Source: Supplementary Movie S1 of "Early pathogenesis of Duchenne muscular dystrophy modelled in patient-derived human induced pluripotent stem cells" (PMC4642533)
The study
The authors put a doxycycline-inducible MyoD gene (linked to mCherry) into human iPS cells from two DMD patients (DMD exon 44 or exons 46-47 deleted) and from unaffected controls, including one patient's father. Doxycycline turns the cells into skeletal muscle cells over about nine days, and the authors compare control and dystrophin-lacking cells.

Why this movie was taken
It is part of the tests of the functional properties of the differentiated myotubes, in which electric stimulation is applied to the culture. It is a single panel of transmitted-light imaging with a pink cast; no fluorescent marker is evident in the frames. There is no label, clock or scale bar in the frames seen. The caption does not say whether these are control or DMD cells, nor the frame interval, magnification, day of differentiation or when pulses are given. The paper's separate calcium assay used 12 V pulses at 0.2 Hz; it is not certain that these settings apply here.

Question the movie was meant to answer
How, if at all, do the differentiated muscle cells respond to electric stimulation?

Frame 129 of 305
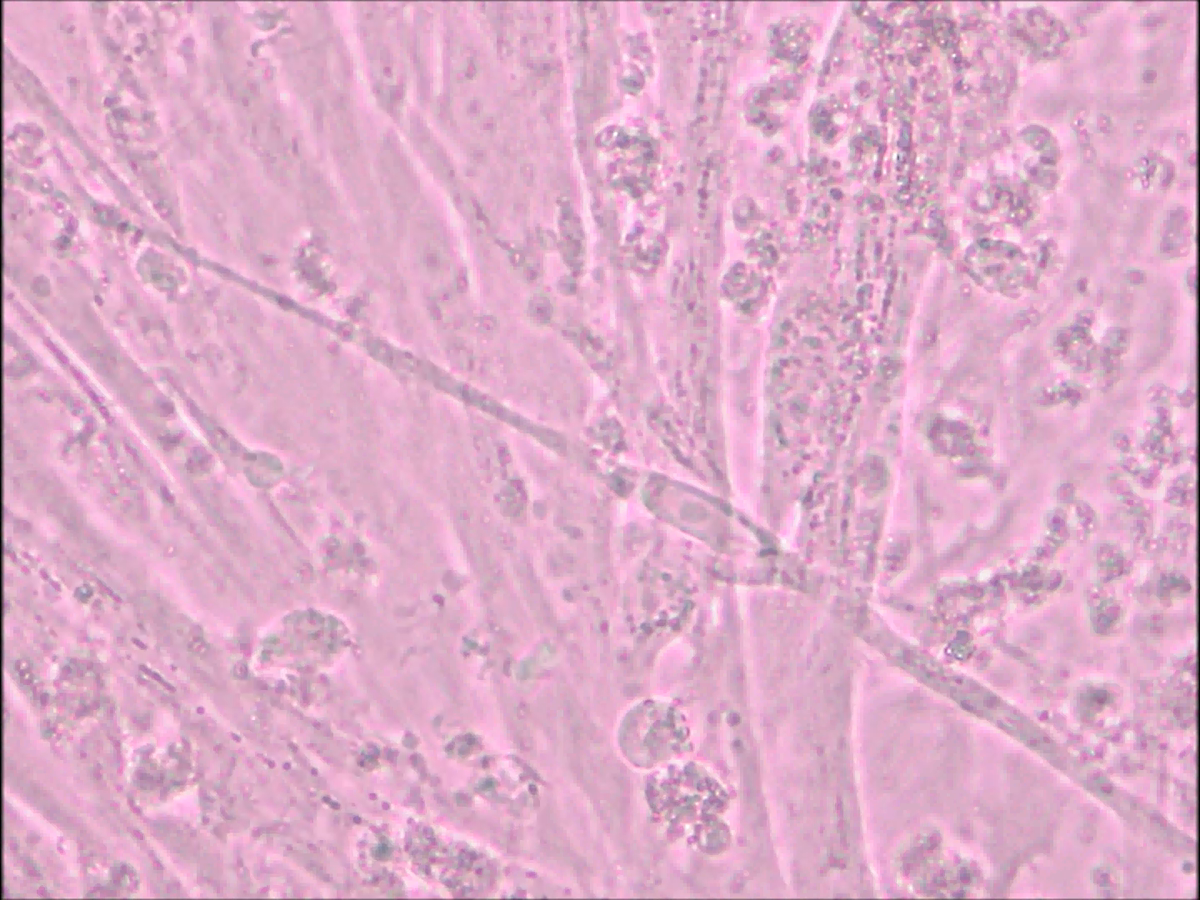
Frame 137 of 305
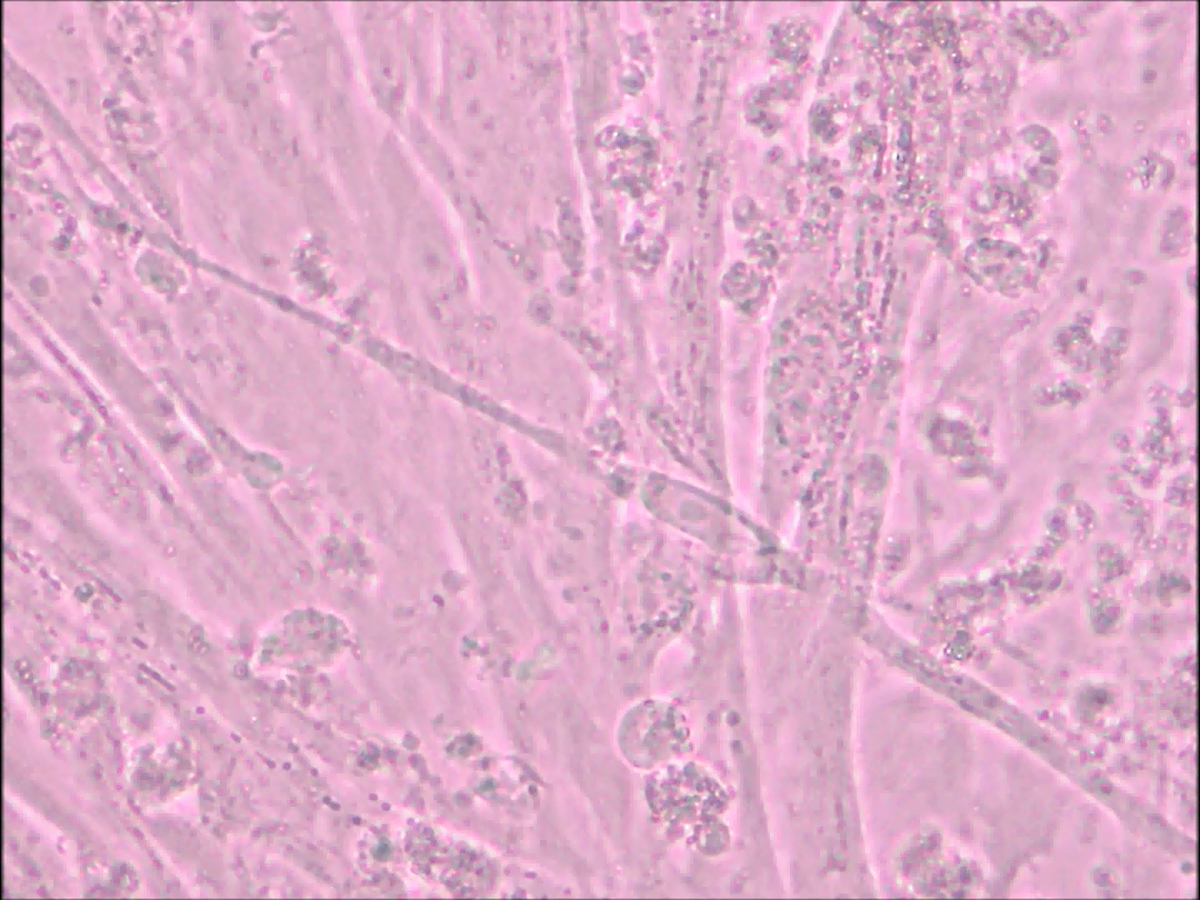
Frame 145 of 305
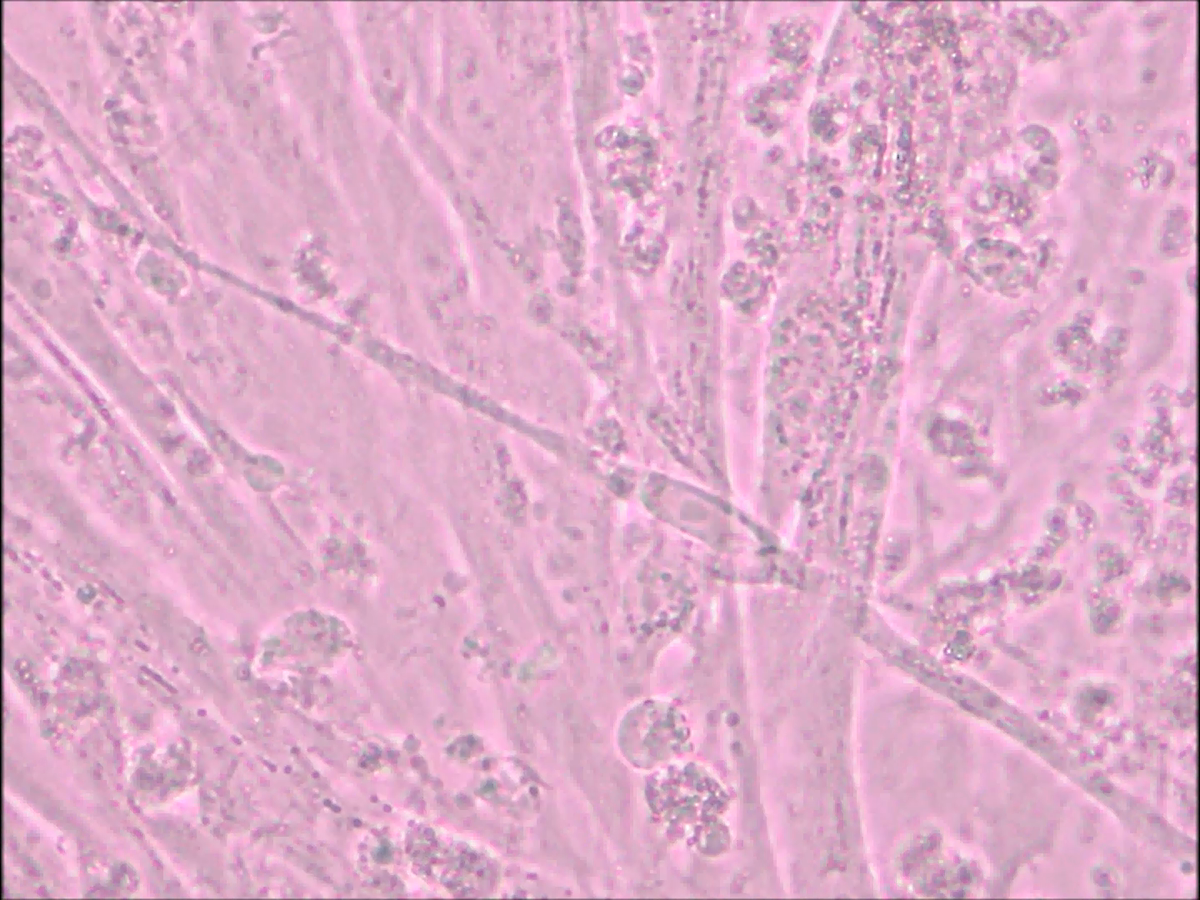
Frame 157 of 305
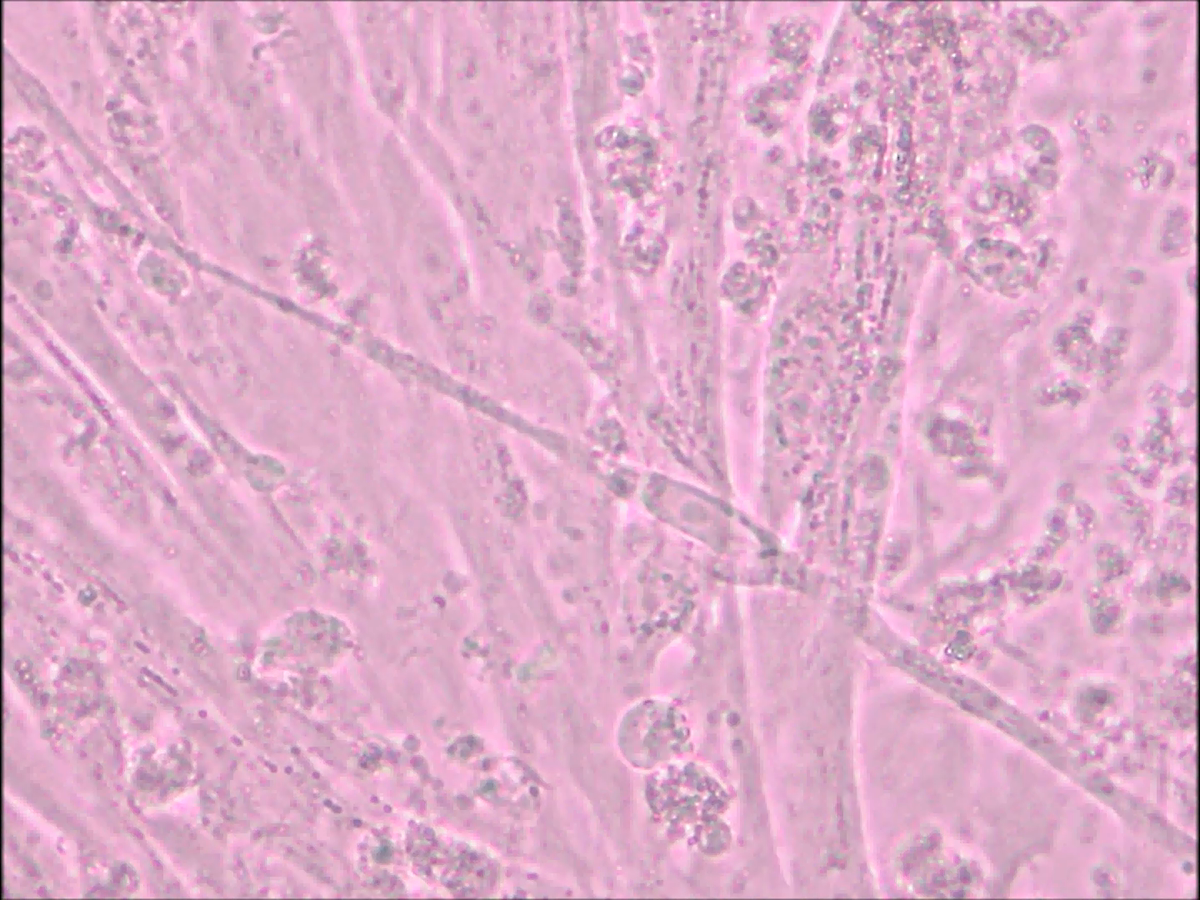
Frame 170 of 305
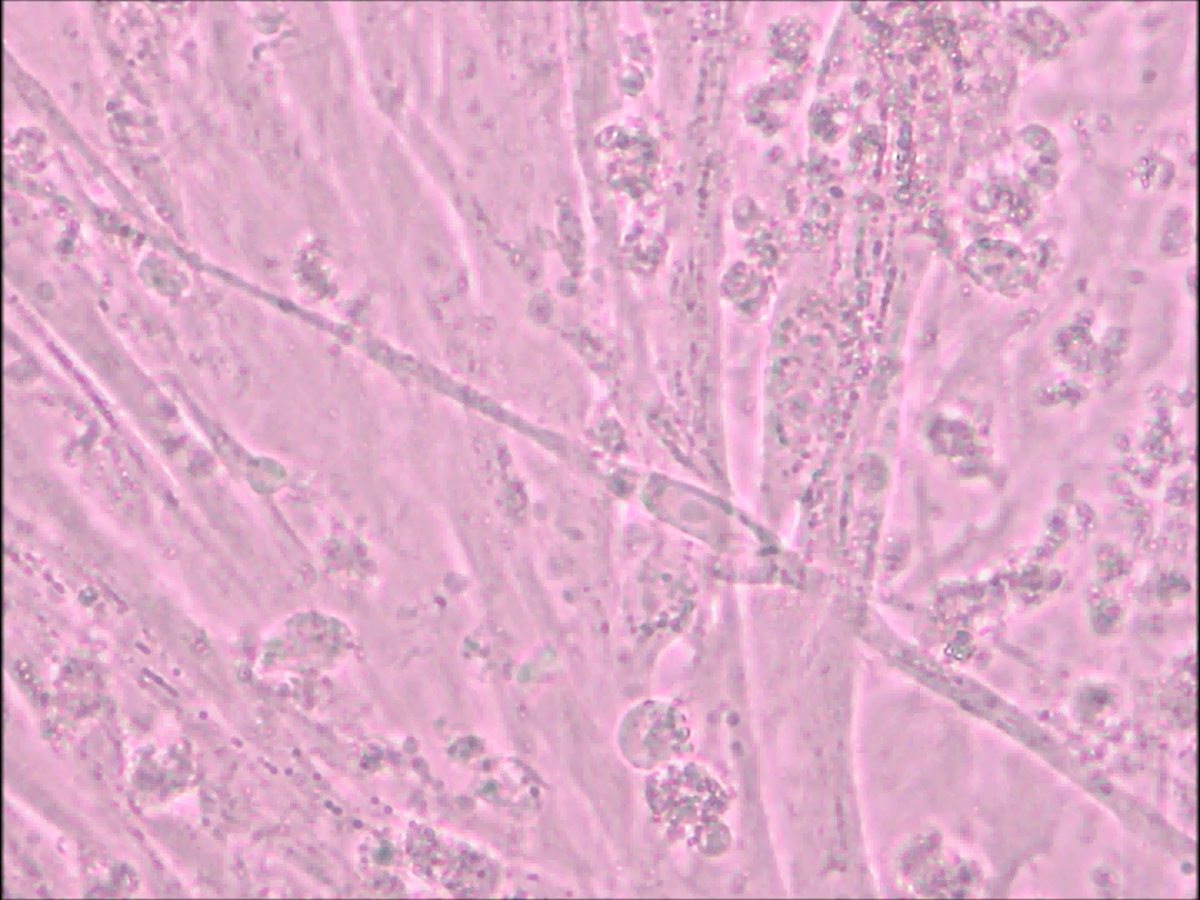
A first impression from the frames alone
The largest contraction occurs only once and relaxes for much longer than a neighbour's twitch. The parallel myotubes lurch along their axis between frames 125 and 129, peak near frame 135 and creep back until about frame 177, longer than one full interval of the broad cell, whose own twitch is over in about 20 frames. The onset falls within a few frames of the broad cell's fifth twitch, yet the next event near frame 153 neither restarts nor visibly interrupts the relaxation, and no comparable contraction follows. In muscle, slow relaxation can come from slow calcium reuptake, prolonged release or viscous, compliant attachment. The single firing could be a rarely reached threshold, a spontaneous event or a tug from a contracting cell beyond the field's edge; these causes are inferred.

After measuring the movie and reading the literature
One big muscle lurch, probably pulled from off-screen
In a dish of lab-grown human muscle cells that twitch about ten times, one side of the field lurches strongly only once and settles slowly, and most of the visible tissue there is stretched rather than shortened, so a contracting cell outside the picture probably pulled it.

Limits first: this is one event in one unlabelled movie. The fibre ends, the stimulus marks, calcium and a no-pulse control are all missing, so cause and mechanism are untested.

The lurch is real. At the fifth of ten twitches of the broad cell, left-side tissue moves a median 5.3 px to the upper left, against 0.3-1.5 px at pulses outside the event and its tail; resting noise is 0.025 px and the right side stays still. It is slow: 20.6 frames wide at half height, against 9-12 for the broad cell, and 39 frames from half-rise to 10%. One claim fails: relaxation stalls, and in places reverses, when the sixth pulse comes, at least partly from a neighbour's tug.

Who contracts? A shortening fibre brings its landmarks together. The broad cell does so by about 1% on 10 of 10 twitches, so the method can see it. On the left, 32 of 36 strip-times show significant net stretch toward the upper-left edge and none significant shortening; in the parallel-myotube band 178 of 255 landmark pairs move apart and 44 closer. The named myotubes are therefore probably passengers, towed by a cell outside the field.

Three measurements pull the other way. In the lower-left area pairs are nearly evenly split (68 apart, 53 closer, of 138), and two half-strips shorten by 0.5-0.9%, as much as the control cell. This lies beside still tissue and may be boundary shear, but local contraction is not excluded. The tissue nearest the supposed source does not move first, and one late-relaxing spot lies inside the field. I put the off-field tow at 70% and lower-left contraction at 25%. Nothing here tests calcium reuptake, and the cells' genotype is unknown.

Was it evoked? It lags the broad cell by 7 frames; the upper-left sheet lags by 4-6 in four measurable responses. That leans toward evoked, about 60%, but chance alone would give it roughly one time in four. A stronger fifth pulse is unlikely, since the broad cell's twitch was ordinary.

A by-product is better counted: the sheet moves at 5 of 10 pulses (1, 3, 5, 7, 10), beside a cell that follows 10 of 10. Codec refreshes do not explain it, though the sheet may itself be pulled.

The paper says only that stimulated contractions were observed; none of its five figures or the supplement shows motion. Incomplete response, spontaneous twitching and stimulus fidelity are known in cultured myotubes. This is a new instance of familiar behaviour, of modest interest.

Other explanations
WHO CONTRACTED. (a) Off-field tow, 70% (above). (b) Visible cells in the lower left shortened actively, alone or with the off-field pull: 25%. For: 53 of 138 pairs closer and 0.5-0.9% half-strip shortening there. Against: 32 of 36 strip-times show net stretch and the parallel-myotube band is stretched. (c) The named parallel myotubes contracted and relaxed slowly through calcium handling: under 5%. For: 44 of 255 pairs closer; ends unseen. Against: 178 of 255 apart, while the same tracking detects shortening in the broad cell. (d) Drift, focus or codec: under 1%. Against: still right side, re-key controls.
WHY ONCE (compatible with a or b). Rarely reached threshold or other evoked response: about 60%. For: half-rise lags the broad cell by 7 frames, near the sheet's lag of 4.1-6.4 frames in 4 measurable responses; units in this field do differ in pulse-following. Against: n = 1. Spontaneous twitch: about 40%. For: n = 1; a chance fall within about 4 frames of the expected latency is roughly 1 in 4. Stronger pulse 5: unlikely, the broad cell gives 1.78 px against 1.52-1.96 px at the other pulses.
WHY SLOW. Slow relaxation of the puller or recoil of a stretched layer: not separable. The sheet returns faster (13.3-16.4 against 20.6 frames), mildly against recoil alone.

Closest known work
Passages opened in each; full texts not read end to end.
PMC7712960, nearest: iPSC-derived human myofibres under field stimulation (0.33-1 Hz), fidelity to each stimulus assessed, spontaneous separated from induced contractions. Same: pulse-following in iPSC muscle. Differs: example traces of synchronous fibres; no skipping or towed neighbour in those passages.
PMC8534131: normal, DMD and repaired iPS myotubes at 1 Hz; displacement and percentage contracting (about 10% without prior stimulation culture). Same: incomplete response. Differs: no pulse-by-pulse or strain analysis.
PMC3534077: mouse C2C12, about 80% contract in step with 1 Hz pulses, a few spontaneously; shortening measured between two points. Same measurement logic.
PMC10427763: PIV on optogenetic myotubes; contraction heterogeneous along a cell, slower relaxation when untrained.
PMC6695424: human myotubes respond poorly and adhere flatly.
PMC8615222: same MyoD DMD iPSC system, motion imaging, population velocity.
LEFT AS NEW: only this instance, i.e. 1 large tow-like event and one unit following 5 of 10 pulses beside one following 10 of 10. No principle is new.

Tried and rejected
Drift or focus. Codec re-keying as cause of the event or of the every-second-pulse pattern. Stronger fifth pulse. Strict alternation of the sheet, e.g. by pulse polarity: it skips 8 and 9 and moves at 10. Relaxation uninterrupted at pulse 6. Shortening of the named parallel myotubes: not supported. NOT rejected: local shortening in the lower left. Failed step: coarse axial-line profile lacked data near the edge, replaced by a denser grid; single dense-grid blocks are noisy along fibres, with isolated 8-9 px values. Nine of the ten allowed literature searches run found no closer case.

